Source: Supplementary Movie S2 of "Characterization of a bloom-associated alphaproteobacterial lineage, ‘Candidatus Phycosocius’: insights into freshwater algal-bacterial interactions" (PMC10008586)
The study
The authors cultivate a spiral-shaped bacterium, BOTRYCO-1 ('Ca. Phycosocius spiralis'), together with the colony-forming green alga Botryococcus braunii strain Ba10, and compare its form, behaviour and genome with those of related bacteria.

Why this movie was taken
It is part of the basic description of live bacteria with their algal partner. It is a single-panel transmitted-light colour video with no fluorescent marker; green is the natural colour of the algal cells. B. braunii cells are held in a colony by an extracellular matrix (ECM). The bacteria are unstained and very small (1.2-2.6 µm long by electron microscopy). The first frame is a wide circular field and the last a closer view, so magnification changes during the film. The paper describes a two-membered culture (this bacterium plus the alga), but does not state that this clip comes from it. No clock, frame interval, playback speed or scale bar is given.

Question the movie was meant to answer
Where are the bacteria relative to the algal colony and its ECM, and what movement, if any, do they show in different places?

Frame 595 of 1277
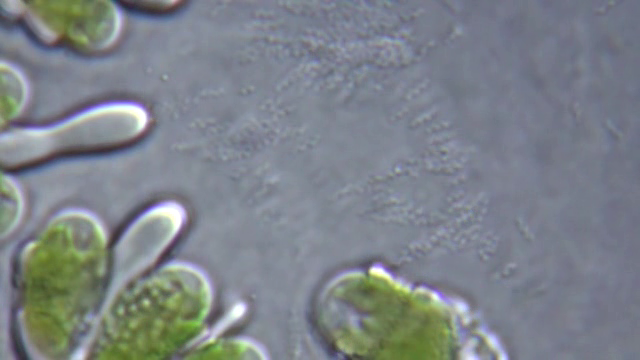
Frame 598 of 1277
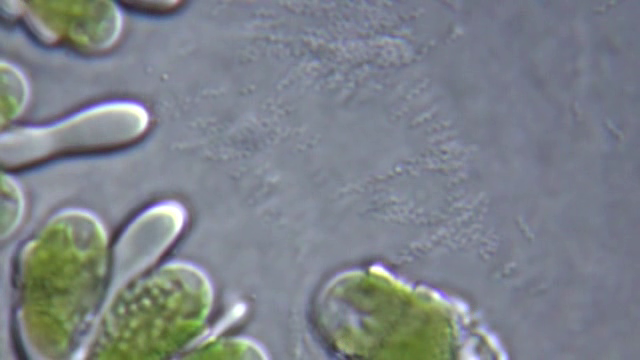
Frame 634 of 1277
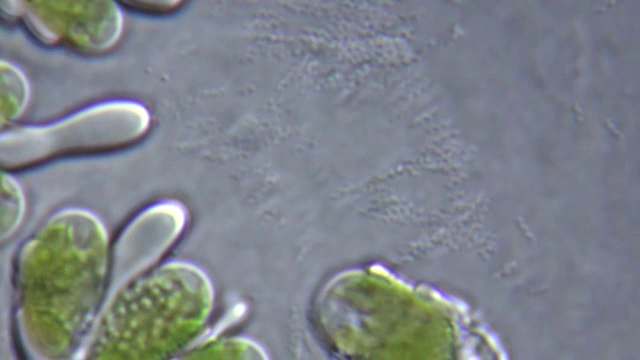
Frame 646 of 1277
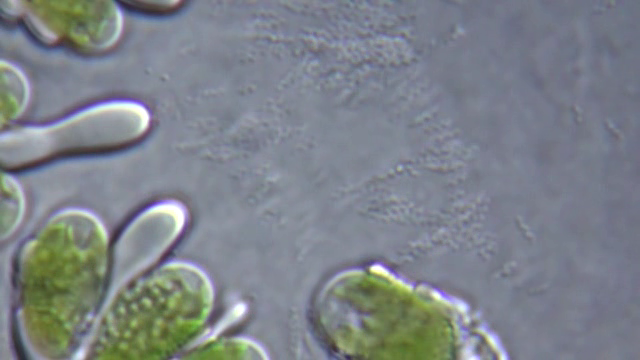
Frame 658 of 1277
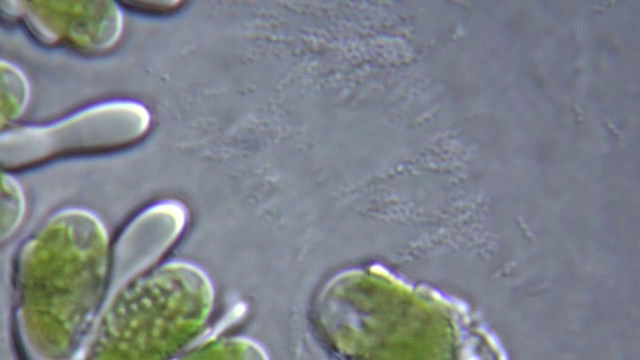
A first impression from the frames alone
One row of bacteria slides outward past neighbours that barely move. Seen: the row advances along its own axis by about 2 µm (assuming a 10 µm algal cell), with its grains largely in order, while adjacent patches and the algal margin shift 0.1-0.2 µm. Inference: a local strip of matrix is flowing, a sheath fibril is being drawn out, or the cells push the row by growth or gliding. Nothing in the background predicts ordered movement of a file of cells. Zoom, stage drift and the brief focus change cannot move one row past the patches beside it.

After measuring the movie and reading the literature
One row of bacteria slides outward through jelly
In the jelly around one algal colony, a single row of bacteria slides steadily outward while ten other nearby groups move at least three times less, and the pattern looks more like the jelly carrying the row than like swimming, although that was not tested directly.

A spiral bacterium lives in the clear jelly around colonies of the alga Botryococcus. In this film most bacteria in the jelly sit in patches and radial rows. The first reader noticed one row sliding outward. That is real, and it is one row in one film.

The tests that would prove the cause are missing: no inert tracer, killed bacteria or uncompressed mount is available. The one driver test I could run came out against a simple squeeze: the row's bright grain roughly doubles its speed while the colony spreads at a constant rate.

Seen: with images registered on the outlying algal pair, the grain travels about 31 pixels, roughly 2.5-3 µm (scale inferred). It never steps backward in 44 steps. Of 17 points along the row that pass a forward-backward check, 15 move more than 7 pixels in the undisturbed window. Ten other bacterial groups have medians of 1.2-3.6 pixels against 12.2 for the row and 6.5 for its outer fan; 22 of their 369 windows exceed 7 pixels, 11 of them in a weaker moving site in the top patch. Kymographs show parallel grain tracks, and the slide had begun during the zoom.

The neighbours are not still. Algal cells advance about 1.6 pixels and the long lobe about 6 while the pair moves about 0.3. Speed falls sharply on the upper flank and gradually on the lower one, as if neighbouring material were dragged, though the front is irregular. Streaks behind the tail move along the same line, but may be out-of-focus bacteria. Row grains largely keep their pattern; the front changes more.

Inferred: a stream of soft matrix carries the row, about 65%. Propulsion by the bacteria (about 18%) and a drawn-out fibril (about 14%) remain possible. Pressure from the mount is plausible from the flat cell layer but untested; the liquid edge does not visibly move.

The paper uses this film for burrowing and for nonmotile cells deep inside. The text passages and Figs 1, 5, S1 and S2 show no sliding row. The nearest known result is matrix lipid exuding from pressed Botryococcus colonies; creeping bacterial streamers are a mechanical relative. What is new is a measured single case. It carries a caution: in such films, displacement alone should not be read as motility. Movie S1 has no colony, so repetition cannot be tested.

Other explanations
1. Bacteria propel or push the row (burrowing, swimming, growth): about 18%. For: paper reports burrowing; changeable front; late speeding up unrelated to the colony. Against: 0 of 44 steps reversed, though the paper describes back-and-forth motion; shared motion; drag of the lower flank; motion behind the tail. Single-cell swimming within the row is not resolved.

2. A sheath fibril or strand drawn out elastically: about 14%. For: radial fibrils in Fig. S2, sharp upper edge. Against: smooth lower flank and fan-out. Not separable from flow without tracers.

3. Drift, zoom, focus or serial focusing: under 3%.

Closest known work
Nearest opened: PMC3855424 (passages): pressing Botryococcus colonies under a coverslip makes lipids exude from the matrix. Same: colony material moves outward when pressed. Differs: race B, stained lipid, stills, no bacteria or velocities; pressing is not documented for the present film.
PMC4538384 (passages): bacterial flocs sheared into viscoelastic creeping streamers, bead-tracked. Differs: imposed flow, no alga. It cites Das and Kumar 2014, not openable.
PMC6609767 (passages): single bacteria burrow and reverse in mucus; differs, active and reversing.
PMC4486929 (passages): sister symbiont sits outside the ECM; no matrix movement found.
PMC10008586 (source, passages): same film, burrowing and nonmotile cells.
Left as new: one measured case of a bacterial row sliding within an algal sheath.

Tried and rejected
Registration on the algal lobes: they move, so the pair was used. Meniscus retreat as driver: no movement seen, low sensitivity. Serial focusing: oblique tracks. Simple squeeze in step with colony spreading: not supported. My earlier wording 'about ten times less' and 'rigid' was too strong and is withdrawn. Lagrangian tracks give less than path totals because windows probably slip onto slower neighbours. No µm/s given, since playback rate is unknown.

